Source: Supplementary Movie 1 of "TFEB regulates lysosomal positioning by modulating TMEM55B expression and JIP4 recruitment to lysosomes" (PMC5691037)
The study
The authors use cultured mammalian cells to ask what the lysosomal membrane protein TMEM55B does. One tool is a rapamycin-inducible pairing system: rapamycin makes a protein fused to FKBP bind a partner fused to FRB, so a chosen protein piece can be attached to a chosen membrane on demand.

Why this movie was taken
Live ARPE-19 cells (human retinal pigment epithelium) co-express the N-terminal cytosolic domain of TMEM55B fused to RFP and FKBP, and a late endosome/lysosome anchor (melanoregulin residues 1-42) fused to FRB and CFP. Only the RFP channel was recorded, so the signal reports the TMEM55B piece. It appears in inverted greyscale: darker means more RFP. Single panel, confocal, 63x objective, one image every 7 s for about 18 min, played at 7 frames per second. Rapamycin (0.5 µM) is added 3 min after the start; the word "Rapamycin" is printed in the later part. No scale bar or clock is visible in the first and last frames.

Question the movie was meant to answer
Does adding rapamycin change where the RFP signal is in the cell or how it moves, and if so, how soon?

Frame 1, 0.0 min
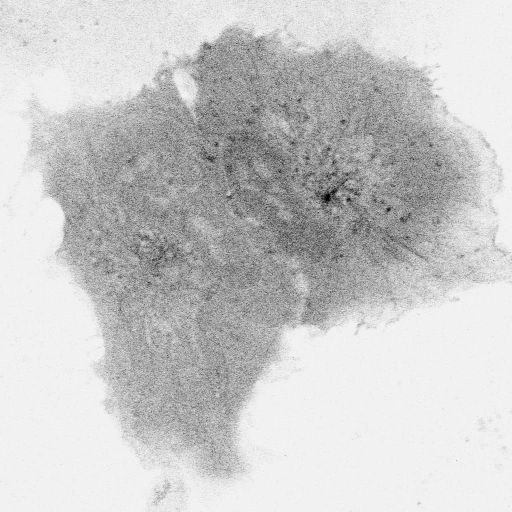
Lysosomes in these epithelial cells normally travel along microtubules, with kinesins carrying them toward the periphery and dynein toward the microtubule-organising centre near the nucleus. The balance between the motors, set by adaptors on the lysosome surface, decides where lysosomes sit. TMEM55B normally spans that membrane. Here its cytosolic domain has been cut free, so it should reach lysosomes efficiently only when rapamycin bridges its FKBP to the FRB on the melanoregulin anchor. The experiment asks whether loading this domain onto lysosomes is enough to change their position or movement.

Before the drug, most of the TMEM55B piece is soluble: RFP fills what appear to be two touching cells almost evenly, out to their thin, ruffled margins. Smoother central areas with paler patches are probably nuclei with nucleoli, which would mean the fusion enters the nucleus too. The pool is not perfectly uniform. One cell has scattered puncta and a compact juxtanuclear focus, and its neighbour has a fainter cluster. These may be lysosomes carrying some RFP already, through weak drug-independent binding or RFP that survived degradation inside them, or they may be aggregates. The anchor is not imaged, so most lysosomes are invisible for now, and their starting distribution cannot be read from this frame.

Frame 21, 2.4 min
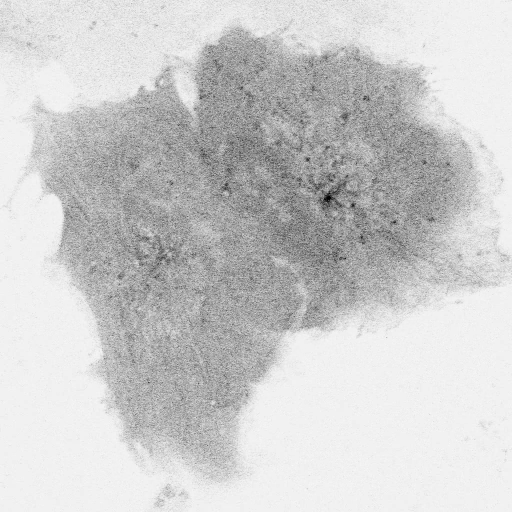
The TMEM55B piece stays mostly soluble through this drug-free baseline: both cells keep an even RFP haze, with no build-up of new puncta or steady movement of signal toward the nucleus. This sets the reference for judging rapamycin, which is due at about 3 min.

The few RFP-positive puncta are not static. In the brighter cell, those scattered around the juxtanuclear focus change position from one moment to the next without a shared direction, while the focus itself holds its place. Such movement makes immobile aggregates less likely and fits vesicles, probably late endosomes or lysosomes, being carried both ways on microtubules. The radial arrangement around the focus suggests that it lies near the microtubule-organising centre, although microtubules are not labelled. The neighbour's fainter cluster also persists.

The brighter cell's nucleus becomes harder to distinguish by 2.4 min, more likely from a small focus shift than from nuclear export.

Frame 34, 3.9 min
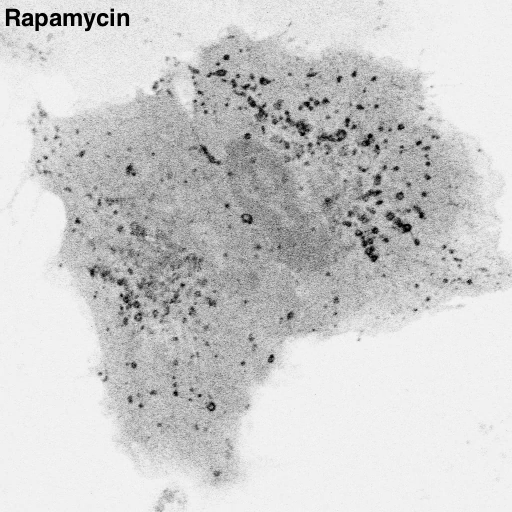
Rapamycin starts to capture the TMEM55B piece on late endosomes/lysosomes within seconds, and loading is still under way at 3.9 min. Faint new puncta appear across both cells at about 3.1 min, are unmistakable by 3.4 min and keep darkening. Many become small rings, as expected if FKBP-FRB pairing holds the protein on the limiting membrane. These membranes have so far drawn down only about an eighth of the brighter cell's cytosolic haze. Its nucleus, slightly richer in RFP before the drug, now stands out because its pool stays level, probably limited by passage through nuclear pores.

Recruitment shows that lysosomes were spread through both cells, including their margins. From about 3.4 to 3.9 min, many shift inward and bunch into short chains and an arc around the juxtanuclear region, while others remain peripheral. RFP on the brighter cell's outer vesicles peaks at about 3.7 min and then falls while total loading still rises, so the shift is not just later loading near the nucleus. This suggests that dynein, probably recruited through an adaptor bound by TMEM55B, is starting to win over kinesin.

The old focus does not brighten while puncta darken around it, so it was probably not a lysosome cluster; it may be fusion protein loosely held near the microtubule-organising centre.

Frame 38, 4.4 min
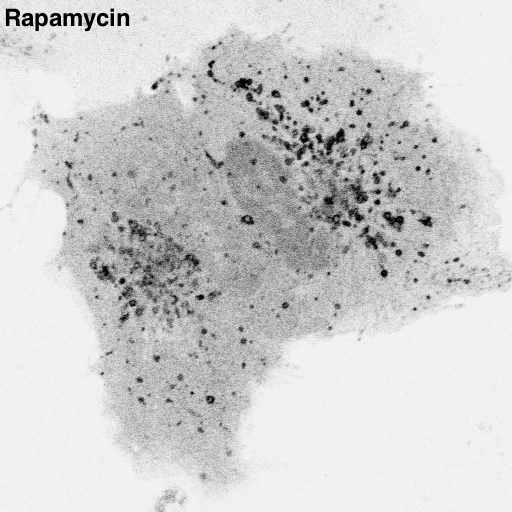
Inward transport now dominates in both cells, less than 90 s after rapamycin. In the cell with the distinct nucleus, lysosomes move in from both sides of the arc, filling much of the clear space beside the nucleus by 4.4 min. Its neighbour's loose group tightens into a rosette, with elongated puncta pointing toward its middle. This radial pattern is expected if dynein pulls lysosomes along microtubules converging on an organising centre. Other work implicates JIP4 as the adaptor linking TMEM55B to dynein; neither is imaged here. The haze building among the converging vesicles may be small or out-of-focus lysosomes, and continued loading probably adds to the darkening.

The response is uneven. Clumps travel inward from the upper margin, yet many peripheral puncta remain, and a large ring overlying the nucleus barely moves, perhaps because it lacks a microtubule track. One vesicle leaves the cluster's lower edge, apparently trailing a thin thread, so kinesin probably still works: dynein is favoured, but outward transport is not abolished.

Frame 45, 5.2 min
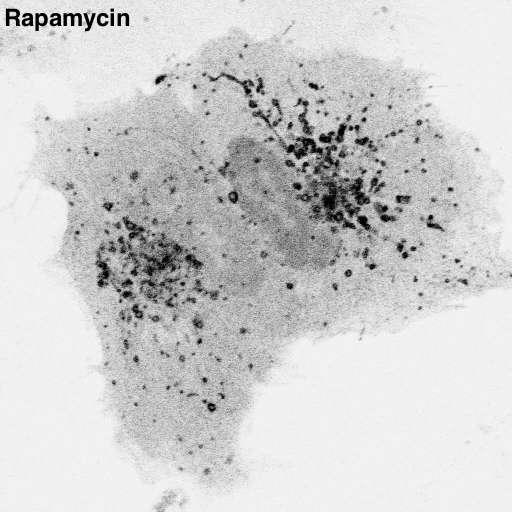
Lysosomes keep converging in both cells about two minutes after rapamycin, and gathering now outweighs loading. Beside the distinct nucleus, scattered vesicles pack around a dense core. The neighbour's rosette fills in, while its upper margin loses puncta. Small puncta line up on a spoke pointing at the first cell's cluster, as expected if they share a microtubule track.

Some membranes also stretch. From about 4.9 min a thin, straight thread joins vesicles along the nuclear edge to the cluster, and by 5.2 min another runs in from the upper margin. Dynein probably draws out tubules where the other end is held, perhaps by kinesin or a tether. Rapamycin also inhibits mTORC1, which could contribute to clustering; this movie has no control for that.

The large ring by the nucleus was not stuck, as I suggested. From 4.6 min it travels along the nuclear edge, led by a thin tail, but away from the cluster, so outward pulling persists or its track runs around the nucleus. Stragglers persist, including a large ring in the neighbour's lower lobe.

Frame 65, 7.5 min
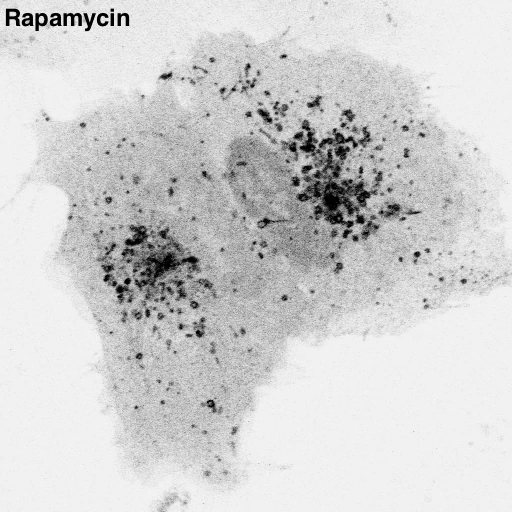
Inward transport continues about four and a half minutes after rapamycin, but lysosomes are now mainly compacting, with less long-range movement than in the first two minutes. Beside the distinct nucleus, the cluster's core darkens while its outer side loses scattered puncta. The neighbour's rosette also gains a dense centre, and its lower lobe thins out. Crowding, or a shrinking supply of peripheral vesicles, could explain the slowdown.

The large ring shows the pulling best. It runs back down the nuclear edge to about where it started, stops near 6.1 min, and from about 6.4 min grows a tail pointing back the way it came. Between 6.7 and 7.1 min it has a tubule at each end, the new one reaching across the nucleus toward the cluster, so opposing motors are probably pulling on one vesicle. The rear tail then withdraws, and by 7.5 min the ring has crept a short way after the leading thread. A leading tubule is what I would expect if dynein gathers on a small patch of membrane while the bulky body lags.

Threads at the upper margin repeatedly change shape and by 7.5 min give way to small vesicles, through either fission or retraction. A dark body at that margin and the neighbour's lower ring hardly move, so some lysosomes probably remain tethered or poorly connected to microtubules.

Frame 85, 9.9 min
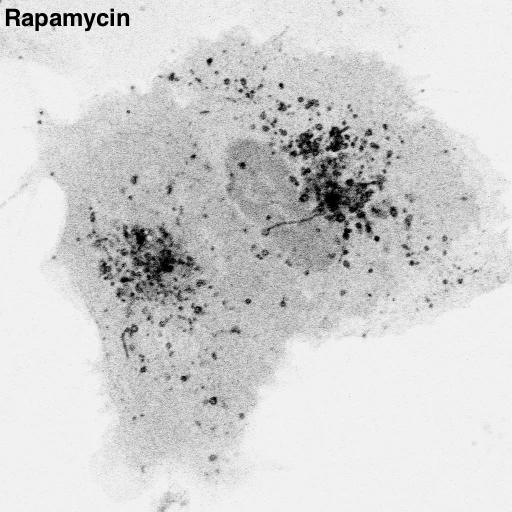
Net gathering is now slow, about seven minutes after rapamycin, and lysosomes mostly rearrange within clusters already formed. Beside the distinct nucleus, the core grows denser and its individual rings harder to resolve, while vesicles above it bunch into two clumps. The neighbour's rosette also tightens. Puncta persist at the margins, so dynein's advantage still does not clear every lysosome.

The ring crossing the nucleus shows a contested pull. Its tubule nearly reaches the cluster at 7.9 min, shortens and thickens by 8.4 min, bends sharply at its tip at 8.5–8.7 min, then extends again to meet the core by 9.7–9.9 min. Motors probably detached, letting membrane tension draw it back, before re-engaging. The body stays nearly in place. It looks smaller until about 9.4 min and partly recovers by 9.9 min, but the nucleus dims and recovers with it, so a focus shift may explain this as well as membrane fed into the tubule. Contact does not establish fusion.

Outward transport also persists. Below the neighbour's rosette a ring-shaped lysosome travels away from the cluster between about 8.1 and 9.5 min, then turns back, and another tubule points outward. Kinesin probably still engages membranes that carry the TMEM55B piece.

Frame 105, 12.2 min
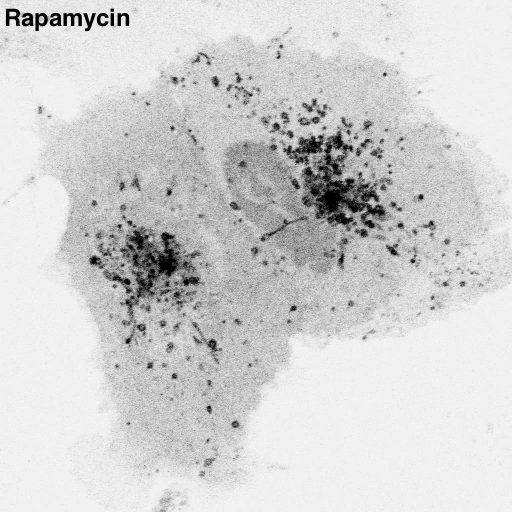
Lysosomes have reached a dynamic steady state about nine minutes after rapamycin: motors keep moving membrane, but there is little further net gathering. Beside the distinct nucleus, the dense core holds its place while the two clumps above it loosen and merge into a continuous field of vesicles by 12.2 min. The clusters are therefore probably held by ongoing dynein activity, perhaps with some lysosome-lysosome adhesion, rather than locked into a solid aggregate.

The tubule crossing the nucleus stays in contact with the core until about 11.4 min, bends toward its lower edge at 11.9 min, then ends short of it by 12.2 min. That retreat argues against stable fusion and fits motors losing their grip. Its body has come no closer to the core during all this pulling, so something probably holds it at the nuclear edge.

In the neighbour, tubules below the rosette straighten, hook and re-form within tens of seconds, and RFP-positive membrane just below the rosette becomes somewhat more abundant. Rings remain in its lower lobe, and puncta persist at the upper margin, so some lysosomes still resist or escape inward transport.

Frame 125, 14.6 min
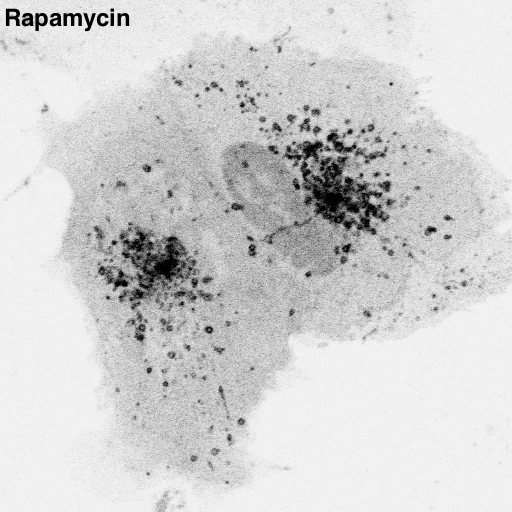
Lysosomes hold their new distribution more than eleven minutes after rapamycin: both dense cores stay in place while the vesicles around them keep shuffling. Because neither cluster disperses, dynein's advantage probably lasts as long as the TMEM55B piece stays bridged to the membrane.

The tubule crossing the nucleus shows that this pull is intermittent. It reaches toward the core through 13.4 min, shortens to a stub by 13.8 min, then touches the core again by 14.2 min and turns wavy by 14.6 min, as if tension had slackened. Its anchored body has now outlasted several such cycles. Below the same nucleus, an elongated element gives way to rounded vesicles by 13.1 min. Above the neighbour's rosette, a short, straight tubule seen on and off from about 12.8 min gives way at 13.8 min to a longer, curved one that is gone in the next image, 7 s later. Another tubule lies in the lower lobe at 14.6 min among persistent rings.

The nucleus still holds clearly more RFP than the surrounding cytosol, and the ratio has barely changed since about 5 min. Slow exit alone, my earlier explanation, is therefore less convincing; nuclear retention may contribute.

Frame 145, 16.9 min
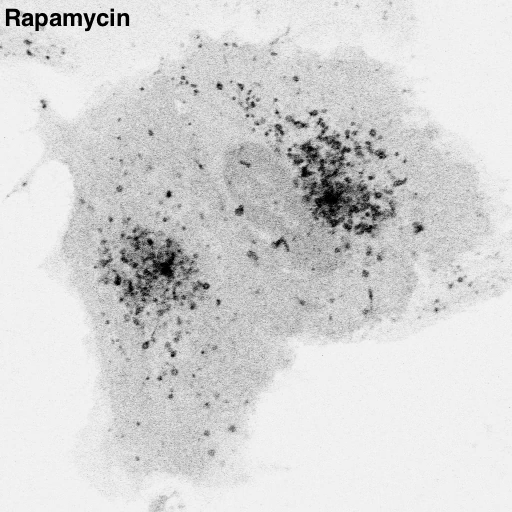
The lysosome clusters hold their places almost fourteen minutes after rapamycin, so the TMEM55B piece still keeps the population gathered while individual membranes are pulled and released. Both cores look looser at 16.9 min, but the nucleus loses contrast at the same time, so a focus shift is likelier than dispersal or nuclear export.

The tubule crossing the nucleus straightens by 14.9 min and stays taut between its ring-shaped body and the core through 15.8 min, as expected when motors pull against a tethered vesicle. By 16.0 min it has fallen back to a stub, and at 16.1 min two arms run from a short stem: one points toward the core but falls short, the other runs away at a steep angle. The arms were therefore probably drawn out afresh rather than by splitting of the taut tubule's tip. They change length for about 40 s. Separate motor groups have probably engaged different microtubules, though whether the second arm is drawn by kinesin or by dynein cannot be told. By 16.9 min both arms have collapsed into a short hook beside the body, probably because the motors detached and membrane tension drew the tubule back.

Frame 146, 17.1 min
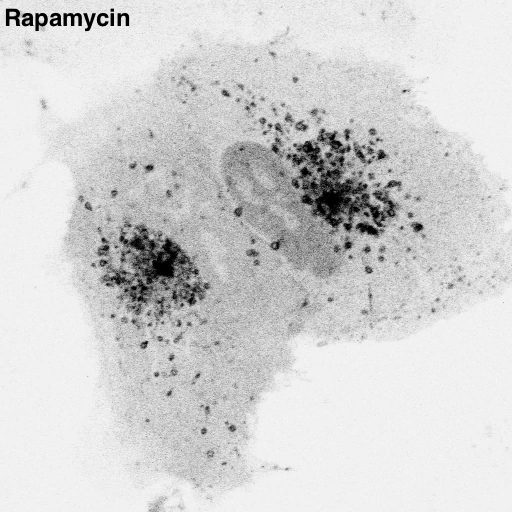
The lysosomes remain gathered fourteen minutes after rapamycin, and the apparent loosening at 16.9 min was not dispersal. In the very next image, 7 s later, both clusters again show dense cores and the nucleus regains its RFP contrast and pale nucleoli. Lysosomes and nucleus recover together too quickly for transport or nuclear import, so the focal plane has returned. For the same reason, the short rod over the nucleus at 16.9 min, now gone, probably lay above or below it.

The tethered vesicle by the nuclear edge has changed appearance: its hook is gone and it is a small closed ring in about the same place. Because the focus jumped at the same moment, the hook may simply have left the focal plane. It had been shortening beforehand, though, so membrane tension may have drawn the last of it back into the body once motors let go. The body's survival through repeated extension and collapse suggests a lasting tether. Scattered rings persist in the neighbour's lower lobe, so gathering remains incomplete.

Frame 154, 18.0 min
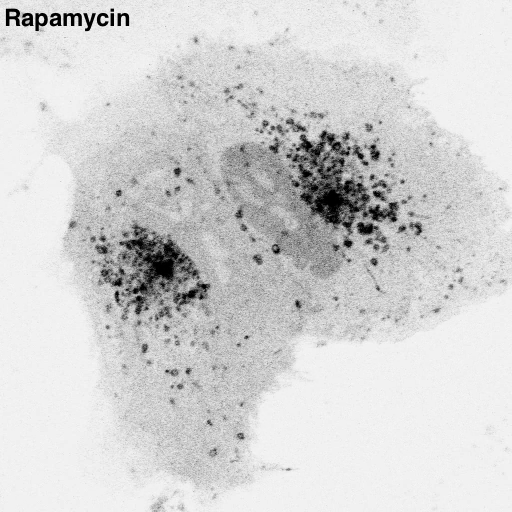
The lysosomes are still gathered at the end of the movie, fifteen minutes after rapamycin. Both dense cores keep their places while the vesicles around them shuffle, so the balance still favours inward transport without immobilising the population.

Outside the clusters, membranes are still being pulled. Beside the tethered ring, small vesicles bunch by 17.4–17.5 min and stretch into a short, dumbbell-like tubule at 17.6 min. By 17.9 min a compact body remains, with separate puncta along the nuclear edge. Fission of a motor-drawn tubule could explain this, but so could vesicles that only touched and parted. The ring itself stays put and grows no new tubule, which supports a tether. Below the nucleus a thread swings from upright to oblique, and puncta persist at the margins.

Overall, rapamycin relocates the TMEM55B piece within seconds, and lysosomes gather within about 90 s. That order fits the domain recruiting dynein, but without an anchor-only rapamycin control this movie cannot exclude a drug effect.

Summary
Lysosomes move along microtubules under opposing motors, so an adaptor on their surface can decide where they collect. Until rapamycin was added at 3 min, the TMEM55B piece was mostly soluble in both cells. From about 3.1 min it appeared on puncta, many resolving into rings, and the cytosolic haze thinned until about 5 min. This fits FKBP-FRB capture on late endosomes/lysosomes. Those lysosomes were initially dispersed, but they began shifting inward between 3.4 and 3.9 min, while still loading, and by 4.4 min inward transport dominated. The mean distance of RFP-positive vesicles from the cluster centres had fallen by about 40% at 5.1 min and by half at 7.5 min. Gathering then slowed, and from about 12 min two juxtanuclear clusters held a dynamic steady state until 18.0 min. Vesicles kept shuffling, some ran outward, and tubules kept extending and retracting, so transport was biased rather than stopped. The likely driver is dynein, which in other work is linked to TMEM55B by JIP4 (PMC8938454). Motors, adaptor and microtubules were not imaged here. Some lysosomes stayed peripheral throughout.

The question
Yes: rapamycin starts moving the TMEM55B piece from cytosol to vesicles within seconds, and the vesicles gather near the nucleus within about 90 s. The movie answers this clearly for location and timing: compare the even haze at 0.0 and 2.4 min with the puncta at 3.1–3.4 min, the converging vesicles at 4.4 min and the dense cores at 9.9–18.0 min. RFP on the brighter cell's outer vesicles falls from about 3.7 min while loading continues, so this is transport, not just late loading near the nucleus. The movie answers only partly for movement and cause. Most lysosomes were invisible before the drug, so their earlier motion has no baseline. Rapamycin also inhibits mTORC1, which may affect lysosome position. Full-length melanoregulin recruits dynein-dynactin through RILP in melanocytes (PMC9586991); only a short piece is used here, and the dispersed lysosomes seen at first labelling suggest that it does not gather them alone. With two cells and no anchor-only control, the domain's own effect is likely but unproven.

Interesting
First, the brighter cell's pre-drug focus (0.0 min) lies almost exactly where its dense core later forms (9.9–18.0 min). The soluble domain may already bind dynein-associated machinery near the centrosome, although pre-labelled vesicles or an aggregate remain possible. Confidence is high for the position, low for the cause. Test: image centrosome, lysosome and JIP4 markers before rapamycin, with and without JIP4.

Second, one vesicle by the nucleus is pulled both ways. It moves away from the cluster (5.2 min), returns, carries a tubule at each end (6.7–7.1 min), then stays put while a tubule toward the core extends, retracts and forks (9.9–16.9 min). JIP4 can bind both dynein-dynactin and kinesin-1 (PMC6831827) and promotes tubule extension on damaged lysosomes (PMC11188082), so one adaptor might serve both pulls. Intermittent motor pulling is likely; the tether and adaptor are unknown. Test: image microtubules and ER contacts, then inhibit dynein or kinesin-1.

Third, some RFP-positive vesicles remain peripheral at 18.0 min, so carrying the domain does not guarantee gathering. They may lack adaptor or tracks, or retain strong kinesin activity. Confidence is high for persistence, low for mechanism. Test: track individual vesicles with JIP4, Arl8 and microtubule markers, and deplete Arl8.

